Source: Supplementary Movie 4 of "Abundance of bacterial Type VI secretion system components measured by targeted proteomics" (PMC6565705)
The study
The authors use targeted mass spectrometry to count the proteins of the Type VI secretion system (T6SS), a contractile machine that bacteria use against neighbouring cells, in three species. In Vibrio cholerae they also film T6SS assembly in live cells under different growth conditions and in mutants.

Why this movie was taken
It compares strains lacking TssE (a baseplate component), VasX (a secreted effector) or both with the parental strain, in cultures grown to OD600 about 1.5. All strains carry TssB-msfGFP (green), a tagged subunit of the T6SS sheath, which can be soluble in the cell or built into a sheath. Only the GFP channel is shown. Four panels: WT (top left), ΔtssE (top right), ΔvasX (bottom left), ΔvasXΔtssE (bottom right). Cells are on a thin pad under a coverslip. Wide-field fluorescence, one image every 10 s for 5 min; clock in min:s. Each panel is 52 × 52 µm; scale bar 5 µm.

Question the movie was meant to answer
Does loss of TssE, VasX or both affect sheath assembly, and if so, how?

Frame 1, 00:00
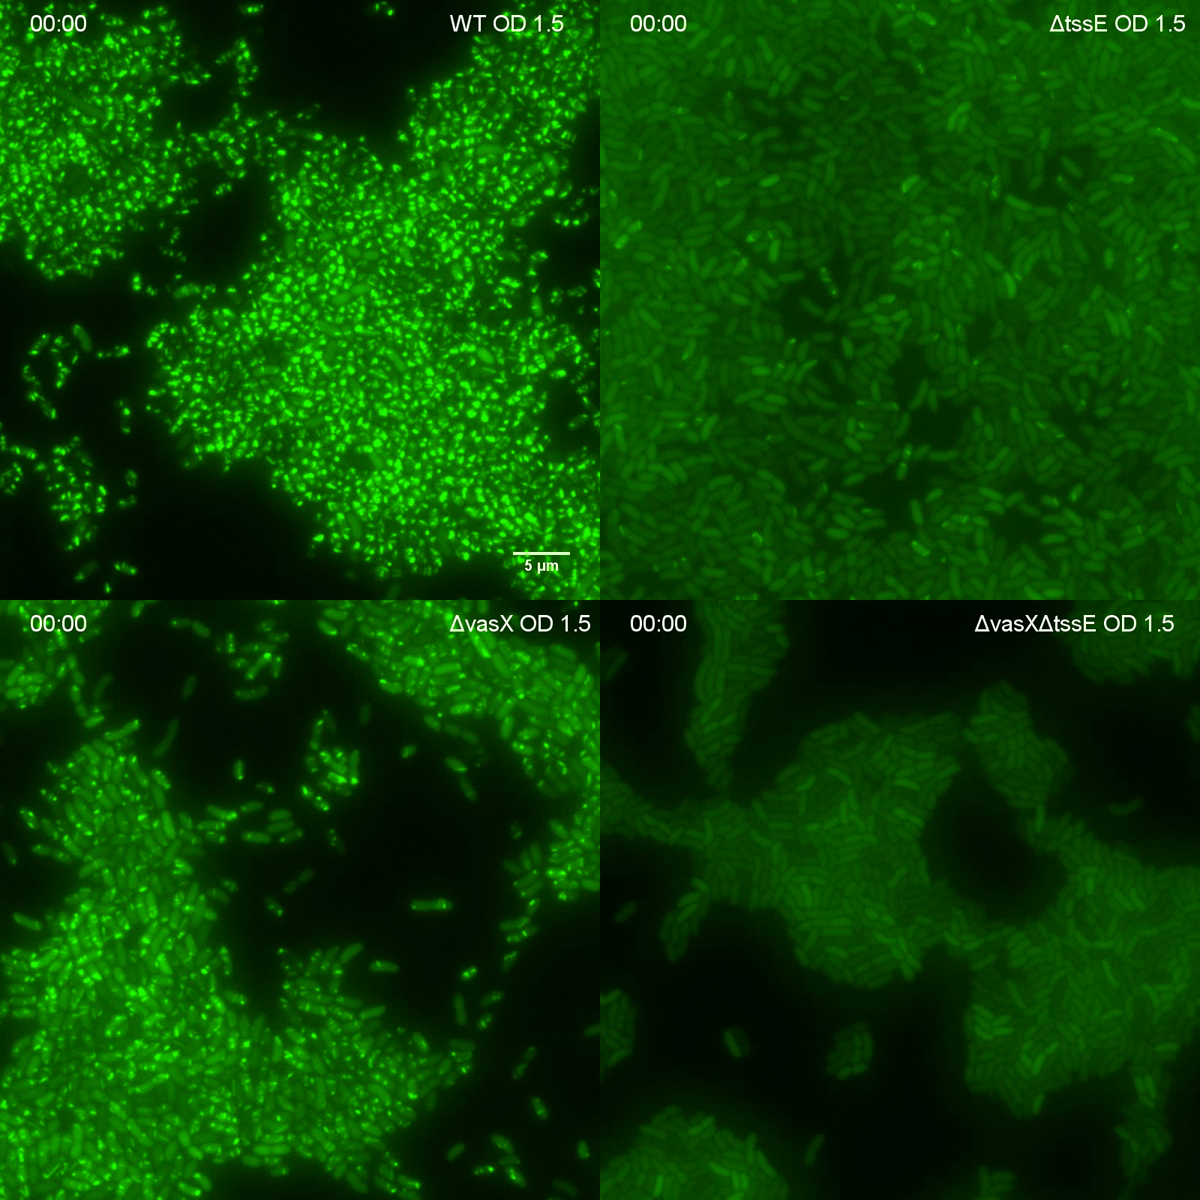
The T6SS is a spring-loaded injector. In *V. cholerae*, a membrane complex docks a baseplate that includes TssE, and an Hcp tube and its TssB/TssC sheath polymerise from it across the cell. From other work, extension takes tens of seconds, contraction takes milliseconds and drives the effector-loaded tube outward, and ClpV then recycles the subunits. VasX, a pore-forming toxin, is one of those effectors. TssB-msfGFP therefore reports how each cell divides its sheath protein between a soluble pool and polymer. The deletions ask whether a baseplate part or a cargo protein is needed to start or sustain that assembly.

The parental cells already hold much of their TssB in concentrated structures: most carry one or more bright foci or short bars over a dimmer cytoplasm. ΔvasX cells also build them, but the foci look smaller and less uniform, and many cells keep an evenly filled cytoplasm. In ΔtssE, TssB is present but almost all diffuse, with foci in only scattered cells, so initiation is probably rare without TssE rather than impossible. The double mutant is diffuse, with no clear foci.

A still cannot distinguish extended sheaths from contracted ones or inert aggregates; turnover over the coming frames should.

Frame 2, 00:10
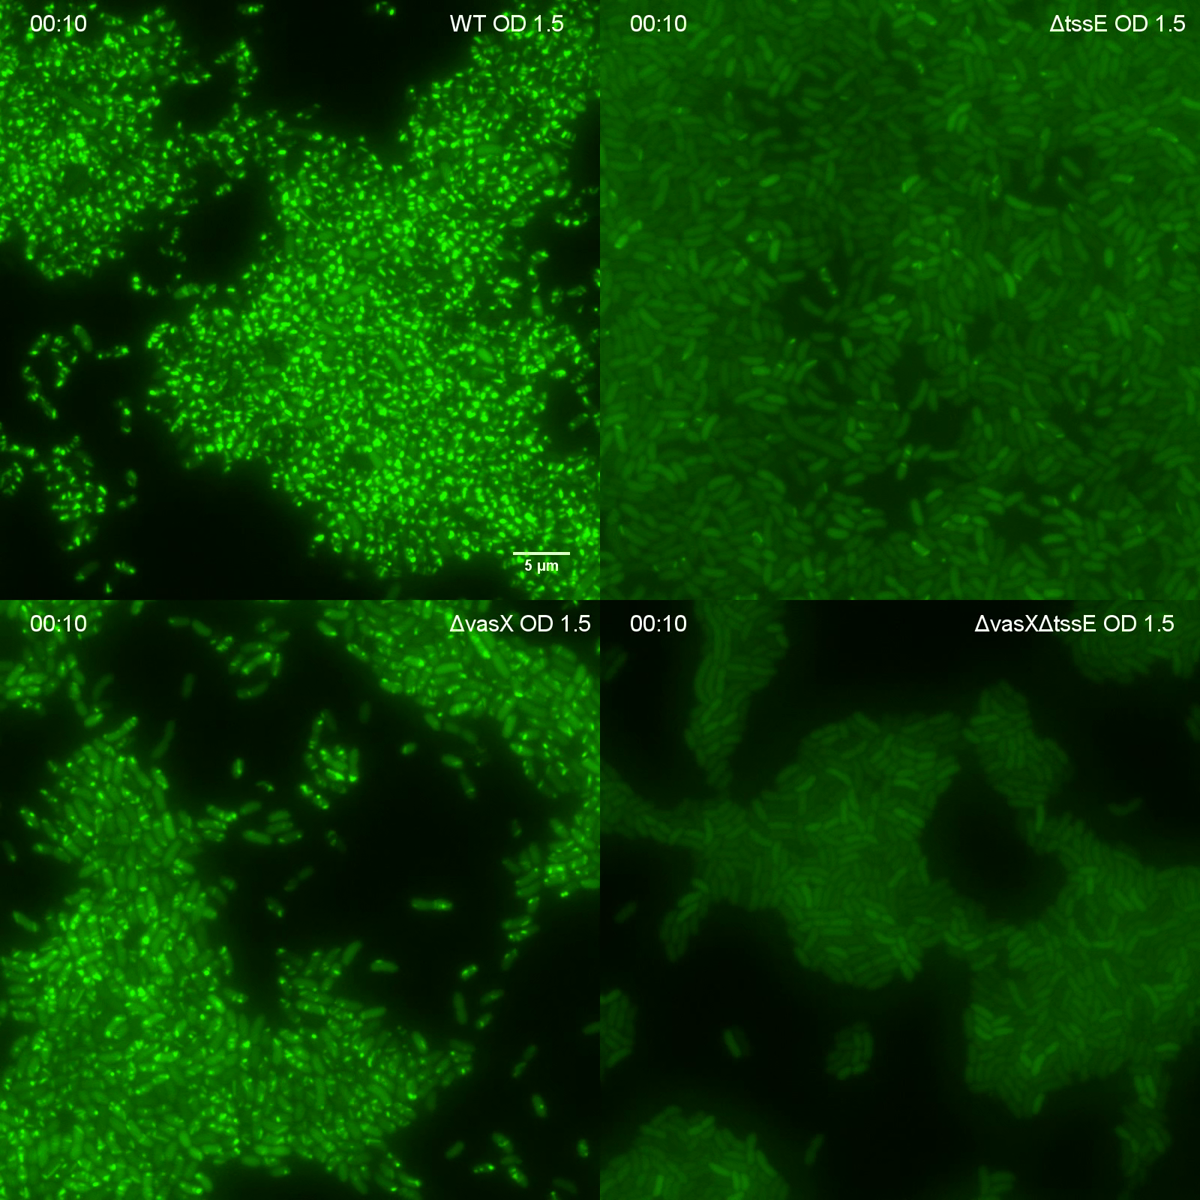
Sheath polymer in the ΔvasX cells is being remodelled within 10 s. In the small group lying in the gap between the large patches, the two largest TssB accumulations, a thick bar and a bright pole, stay where they were, while smaller foci around them shift or fade, and a few isolated cells at the patch edge have fewer or dimmer foci. Some loose cells also pivot slightly, so not every moved spot is turnover. Dimming within a cell suggests live sheaths being fired or dismantled rather than inert aggregates, so VasX is probably not needed for cycling. One step cannot assign a given change to contraction or recycling.

Parental cells change little: in their small groups outside the patch nearly all foci keep their sites over this step, so most sheaths there outlast 10 s. In ΔtssE, the scattered foci also stay put, as short bars or spots, so they could be waiting sheaths or stable assemblies. The double mutant remains diffuse, with no initiation visible.

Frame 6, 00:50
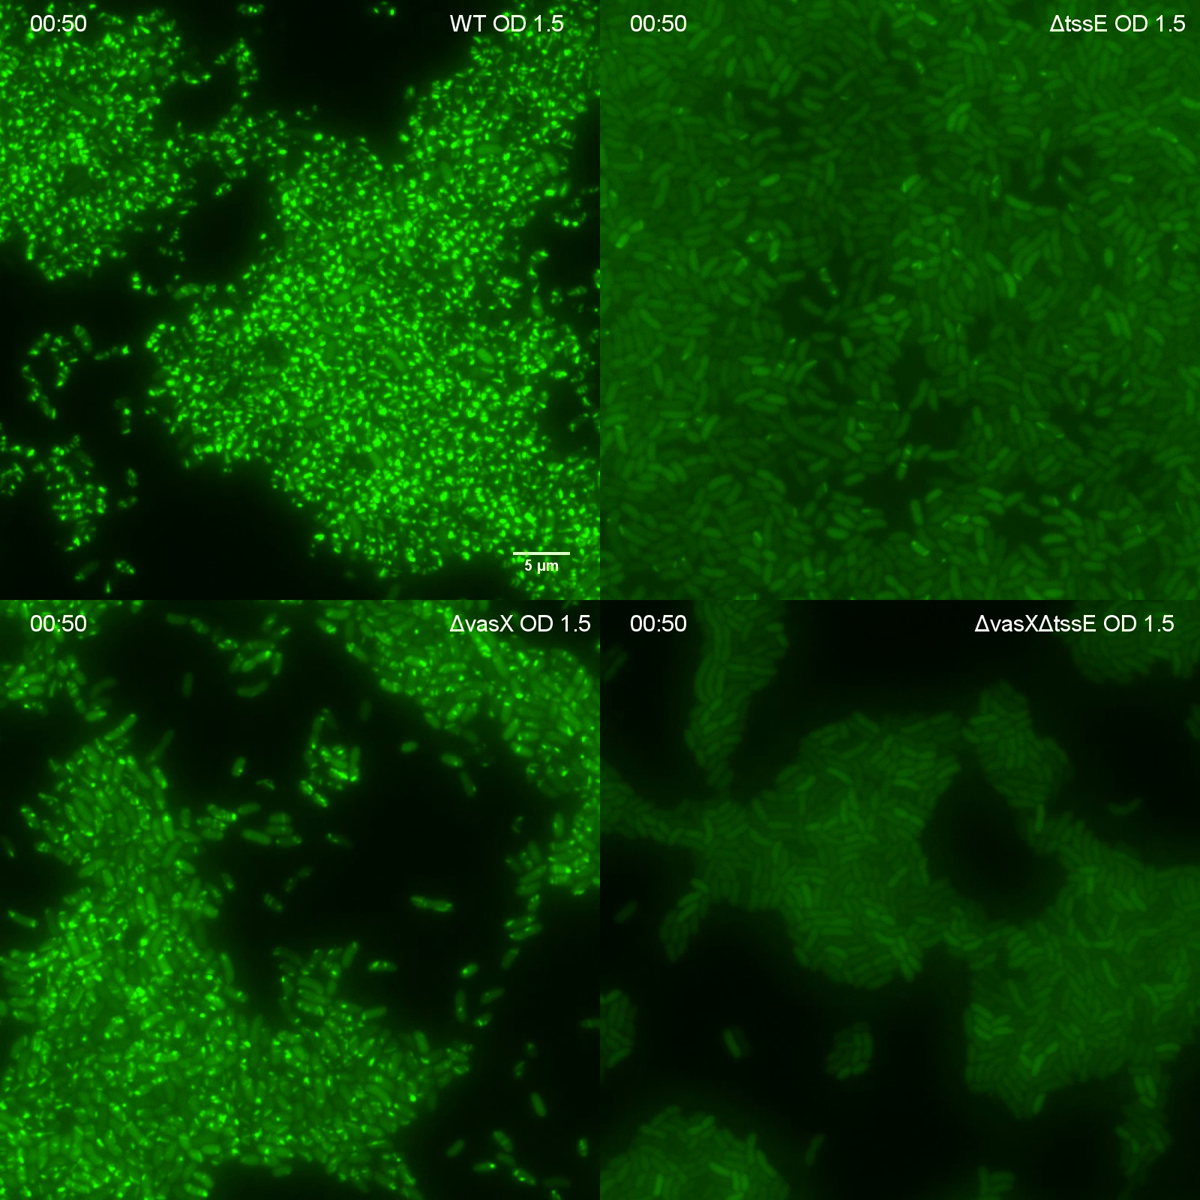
Individual ΔvasX cells are moving TssB both into and out of polymer, which supports continuing sheath turnover without VasX. The isolated rod in the open gap, possibly two cells still joined, starts with its foci in one half and an evenly filled other half. Over 40 s the foci in the rich half lose brightness, as expected if ClpV is returning subunits to the soluble pool, while the other half begins to concentrate TssB by 00:50. Over the same interval, a nearby cell just off the patch edge goes from nearly uniform to carrying distinct bright foci from about 00:40, so it has probably assembled new sheath. Because these changes run in opposite directions, bleaching or a focus shift is an unlikely explanation.

Parental cells keep their high number of foci, and most foci in the small outlying groups hold their sites, so sheaths there often last longer than 40 s. In ΔtssE, the rare foci hold their places throughout, so slow turnover or inert assemblies both remain possible. The double mutant stays diffuse: TssB is available, but no sheath is visibly nucleated.

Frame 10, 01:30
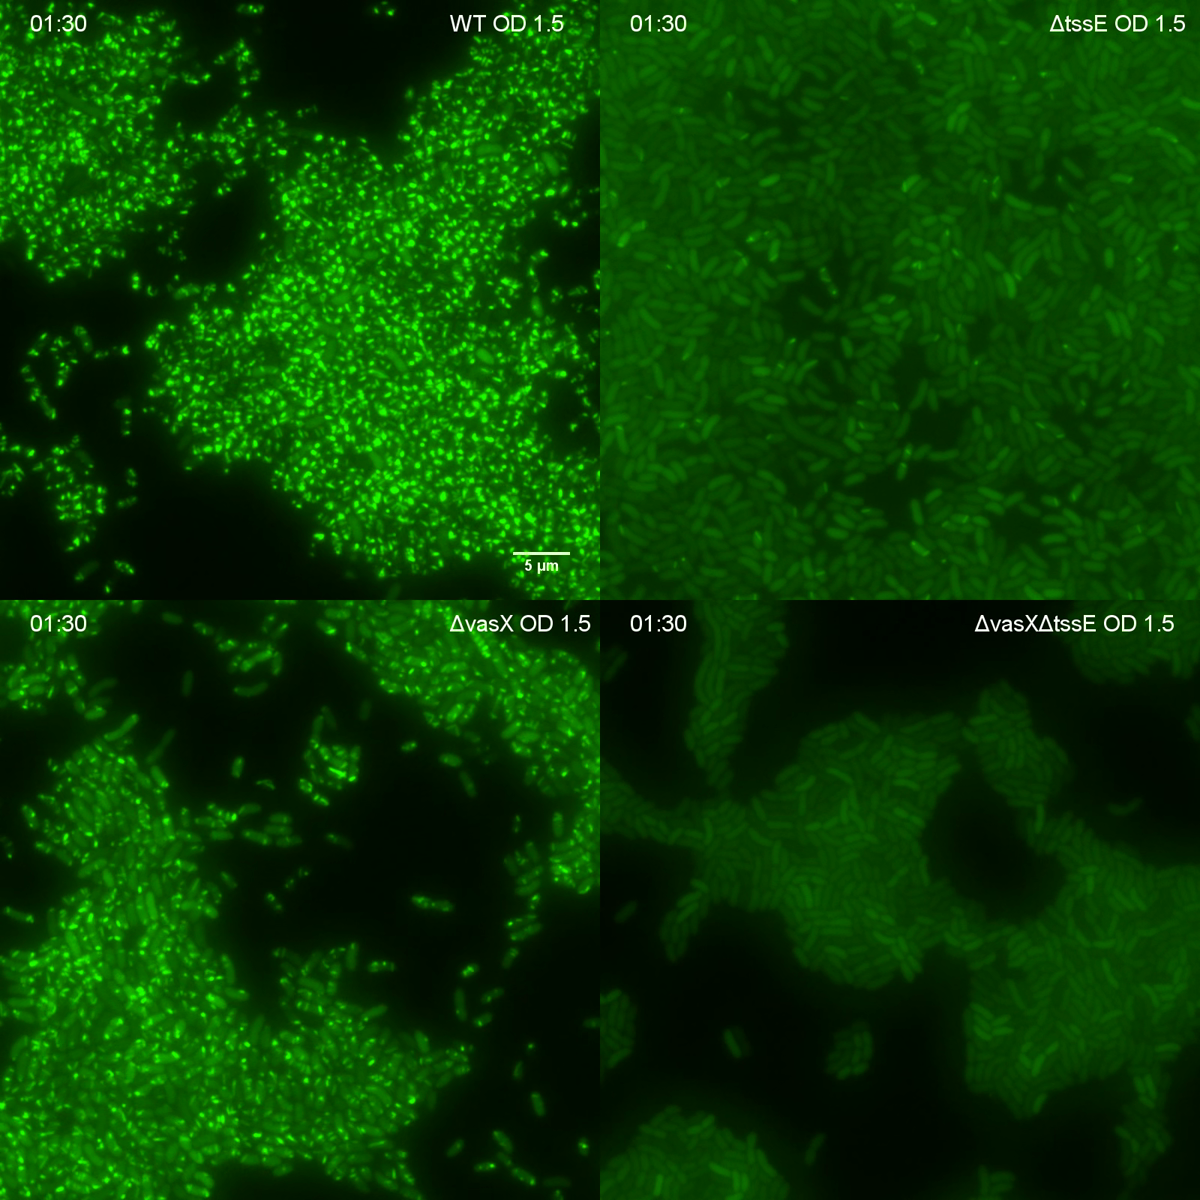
ΔvasX cells are now putting more of their TssB into polymer. Across the field the number of distinct foci is about 10-15% higher than at 00:50. In the isolated rod in the open gap, the half that was evenly filled at the start now carries the brightest foci, while the half that was rich at first is dimmer. Assembly therefore follows loss along the same rod, although not at the same sites. Losing the VasX cargo does not block new assembly.

In ΔtssE, a few of the rare sheaths fire. One bar lying across its cell, unchanged until 00:50, becomes a compact, brighter spot at 01:00 and is fading by 01:30. A second bar compacts and brightens at 01:20. Shortening with brightening is what a contracted sheath should look like, and the fading fits recycling by ClpV. At least some sheaths built without TssE are thus functional machines rather than inert aggregates; most others still hold their places.

Parental cells keep a steady number of foci. The double mutant still shows none, so removing VasX does not rescue the assembly defect.

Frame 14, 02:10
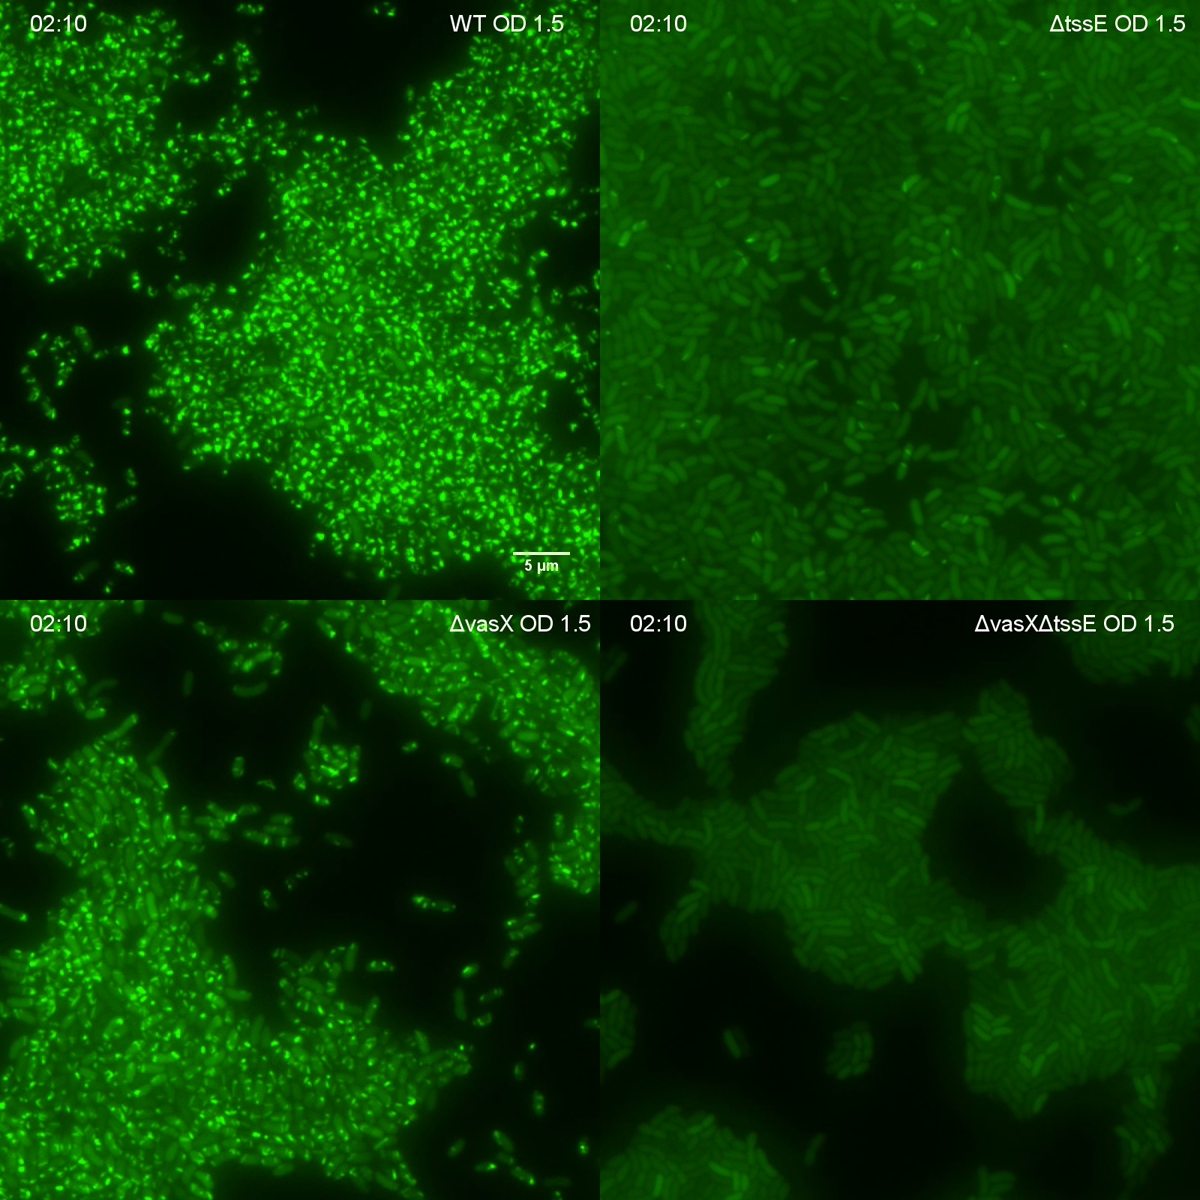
ΔvasX cells continue to shift TssB from the soluble pool into sheath. In the small group between the patches, the upright cell at the edge, evenly filled apart from one bright pole for the first minute, now holds several foci along its length, and the even cell in the middle of the group has also become patchy. The large bar beside it stays bright throughout, so some polymer outlasts two minutes while new sheaths form next to it. Distinct foci across the field again rise by several per cent, whereas the parental number stays level.

In ΔtssE, another long-lived sheath fires. A bar spanning the width of its cell is unchanged until 01:40, turns into a compact spot at 01:50 and is shrinking by 02:10. The sheath that compacted at 01:20 has disappeared by 01:50. Most other foci stay in place, so sheaths without TssE can wait extended for well over a minute before contracting, and are then dismantled. Many parental foci also keep their sites this long, so persistence alone does not mark a stalled sheath. The double mutant stays diffuse despite having TssB, so either no sheath starts or none survives long enough to be seen.

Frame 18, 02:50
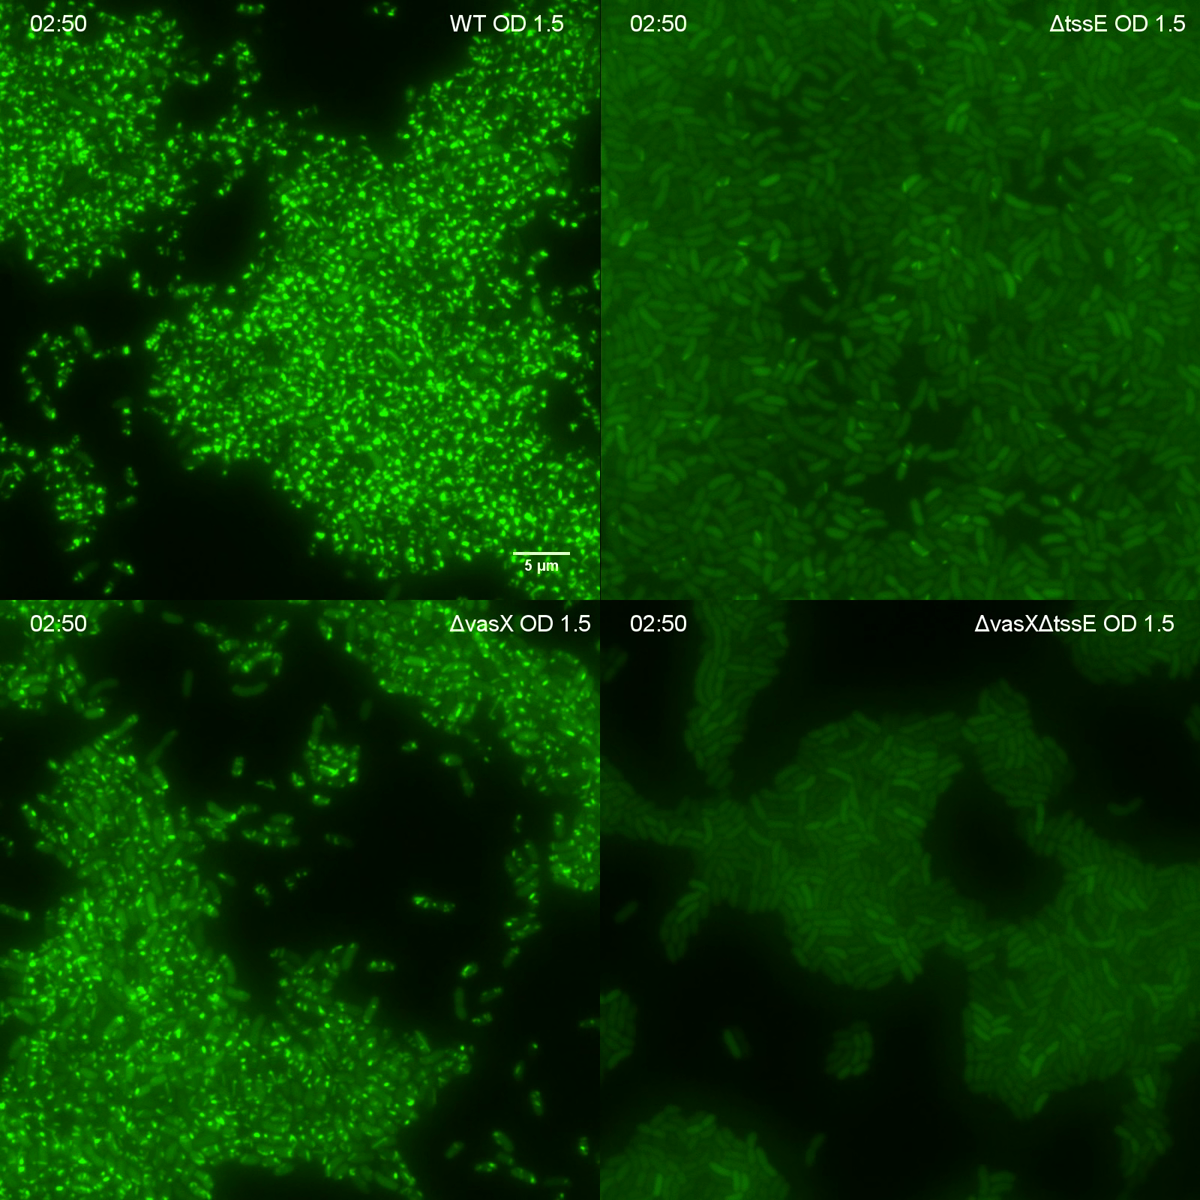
In ΔtssE, the sheath that compacted at 01:50 finishes its cycle: its spot shrinks away by 02:50 and its cell becomes evenly filled, so disassembly without TssE takes about a minute and returns TssB to the soluble pool. As it ends, a different cell's bar, unchanged since the start, shortens to a bright spot at 02:50. Firing is therefore seen again, but in only one or two of many foci at a time; most still hold their places.

ΔvasX cells keep moving TssB between polymer and the soluble pool, but not all of them take part. In the small group between the patches, the foci are rearranged modestly while the group stays rich in polymer. A few cells beside the patches, including some long ones, remain evenly filled throughout this interval. They contain TssB, so they probably lack another component or are between assemblies; poor physiology is also possible. Parental cells still keep most of their polymer, with no net change.

The double mutant shows no sheath, although it still fills a sizeable part of its field. This may mean that losing VasX removes the residual assembly, or that its sheaths are too short or unstable to detect.

